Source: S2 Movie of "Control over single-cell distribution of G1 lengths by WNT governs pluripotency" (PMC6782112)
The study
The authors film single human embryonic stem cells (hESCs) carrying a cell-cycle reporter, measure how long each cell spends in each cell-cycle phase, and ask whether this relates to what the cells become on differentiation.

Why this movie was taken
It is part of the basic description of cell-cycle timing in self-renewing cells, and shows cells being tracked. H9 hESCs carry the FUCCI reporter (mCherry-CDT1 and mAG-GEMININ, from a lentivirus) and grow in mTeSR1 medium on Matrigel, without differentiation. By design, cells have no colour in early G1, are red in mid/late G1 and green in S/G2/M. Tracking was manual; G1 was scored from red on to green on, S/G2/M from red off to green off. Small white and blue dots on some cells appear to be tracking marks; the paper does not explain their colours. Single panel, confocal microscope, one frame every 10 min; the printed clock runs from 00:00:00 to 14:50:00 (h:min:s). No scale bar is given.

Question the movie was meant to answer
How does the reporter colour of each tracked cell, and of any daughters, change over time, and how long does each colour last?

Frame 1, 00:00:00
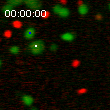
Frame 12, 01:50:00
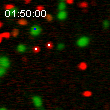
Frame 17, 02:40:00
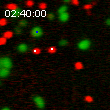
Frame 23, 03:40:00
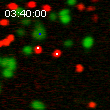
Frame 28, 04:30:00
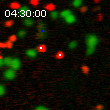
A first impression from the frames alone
CDT1 reporter seems to return during mitosis, before GEMININ is lost, in both tracked mothers. Seen: the white-marked mother's diffuse GEMININ is already tinged with CDT1 by 00:20, and its daughters carry CDT1 at 00:30. The blue-marked mother is nearly pure GEMININ at 03:40, mixed at 04:10, and two mixed patches at 04:30. The isolated right-hand cell stays almost pure GEMININ at 05:00 and its daughters start fainter. Known: the original FUCCI scheme expects a colourless early G1 after division. Inference: CDT1 destruction may already be off before APC/C clears GEMININ, which would explain the near-absent dark G1 and make 'red on' start at or before birth. GEMININ bleed-through is less likely because bright interphase nuclei look less mixed, but dimming GEMININ could unmask steady red background.

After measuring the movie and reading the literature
G1 marker starts rising before stem cells divide
In one filmed culture of dividing human stem cells, the faint red "G1" reporter signal rose before the green "S/G2/M" signal was lost in 68 of 92 measured divisions; why it rises was not tested.

What could not be tested comes first: nothing in these files measures protein degradation, and there are no single-colour controls or faster images. The timing is measured; the mechanism is not.

The reporter should be green through mitosis, dark in early G1, then red. The first reader thought the two tracked mothers gained red before losing green. In the white-marked mother raw red rose from 8.8 to 14.6 per pixel over 20 min as green fell from 61 to 44. In the blue-marked mother red was already raised in late G2, dropped when the signal spread through the cell, then climbed to 13.7 as green halved. These steps are only a few times the noise. The right-hand cell, bright in green, carried essentially no red until its green collapsed. Green therefore leaks little into red, and cells differ.

Two cells prove little, so I measured divisions in the parent field, S1, of which S2 and probably S3 are crops. In 92 isolated divisions mean whole-cell red rose about 50% between 40 and 10 min before green loss, with green at 99%. It rose in 68 of 92, and in 15 of the 19 whose green had not fallen at all. Green nuclei that stayed green, measured the same way, did not change. The surroundings were flat and the rise is present in each third of the movie.

Several results cut the other way. Twenty-four of 92 did not rise, and one of three marked S3 mothers showed nothing. In a fixed aperture, red was as high 70-100 min before green loss as at the end, with a dip between as the signal spread. So the rise may begin in G2, and "returns during mitosis" is narrower than the data allow. Mitotic red at -40 min barely exceeds the unexplained offset in other green nuclei. My selection required later red, which may bias slightly.

Eased destruction of the CDT1 fragment is the simplest inferred cause. Native human CDT1 returns from late S, is high by mitosis and escapes Skp2 in G2. Slow drift from G2 with maturation delay is the main rival.

The source paper reports a colourless phase under 10 min and credits mCherry maturation. Its S1E shows olive mothers in clone 1, uncommented. The remaining novelty is a count of this timing for one reporter in one stem-cell culture. "Red on" is not a clean birth mark, but the likely error is tens of minutes against a G1 of about 4-10 h. The literature search was limited, and the Fucci2a paper was unavailable.

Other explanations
1. Green bleed-through. Against: right-hand cell about 0 red at full green; interphase red 4.3-5.6 whether green is 60 or 200; red rises while green is flat. For: a constant 3.7 per px offset in green nuclei is unexplained. As cause of the rise, about 3%.
2. Unmasking of steady red as green dims. Against: raw red rises with green at 99%. It adds to the visual impression at frames 3 and 28. As the whole story, about 5%.
3. Geometry (rounding, height in the optical section). Against: mask area 241-248 px and green flat. Not excluded if green loss is balanced by better capture. About 8-10%.
4. Gradual G2/M drift: weak synthesis or slow mCherry maturation with no mitotic switch. For: blue mother redder before its signal spreads; 8.6-8.9 per px pre-mitotically against about 5 in green nuclei generally. About 30%.
5. Selection and regression to the mean: S1 events had to gain red later (threshold 1,500 on a difference that included frames near -3 to -1), which could favour low early values. Weakened by the steady climb over five frames; not tested without this filter. About 5%.
6. Uncleaved T2A fusion: predicts red lost with green; opposite seen. Under 3%.
7. Neighbour spill-over: isolation filter and flat ring.

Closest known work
Nearest opened: PMC7473519: human CDT1 re-accumulates from late S and by mitosis reaches about its G1 level while Geminin is high. Same: CDT1 and Geminin coexist in G2/M. Differs: native protein, biochemistry, other cell lines. Left as new: a live, per-cell count of when the FUCCI CDT1 reporter rises relative to GEMININ loss in hESCs.
PMC5294997 (review, opened): CDT1 "clearly not targeted by CRL1Skp2 in G2", mechanism unknown.
PMC6782112 (source, opened): near-absent dark G1, olive mothers pictured, not measured.
PMC10958192 (opened): Fucci(SA) and (CA) designs; passages read do not describe mitotic red for the SA type; figures not seen.
PMC11219882 (opened): PIP-FUCCI CDT1(1-17) returns in G2; different degron.
PMC4320234 (opened): Fucci2 mouse ES cells; no mitotic red in the passages read.
PMC3083515 (abstract only): Geminin persists into G1 in mouse pluripotent cells; a different overlap.
PMC4613862 (Fucci2a, same two-colour T2A layout) not available.

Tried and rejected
Bleed-through and unmasking alone rejected as cause of the rise. The two tracked mothers alone as proof: rejected, single-cell rises are about 2-3 noise SD. First detection gave 181 candidates, some with red neighbours; 160 kept for the fixed aperture, 92 for whole-cell masks. Number of cells rising individually above noise was not determined. Fraction of the G1 level reached was not trusted: bright red is saturated and dark values are clipped. The fixed-aperture trace and the whole-cell trace differ before -40 min; whole-cell totals were not measured in G2, so the start of the rise is not placed.

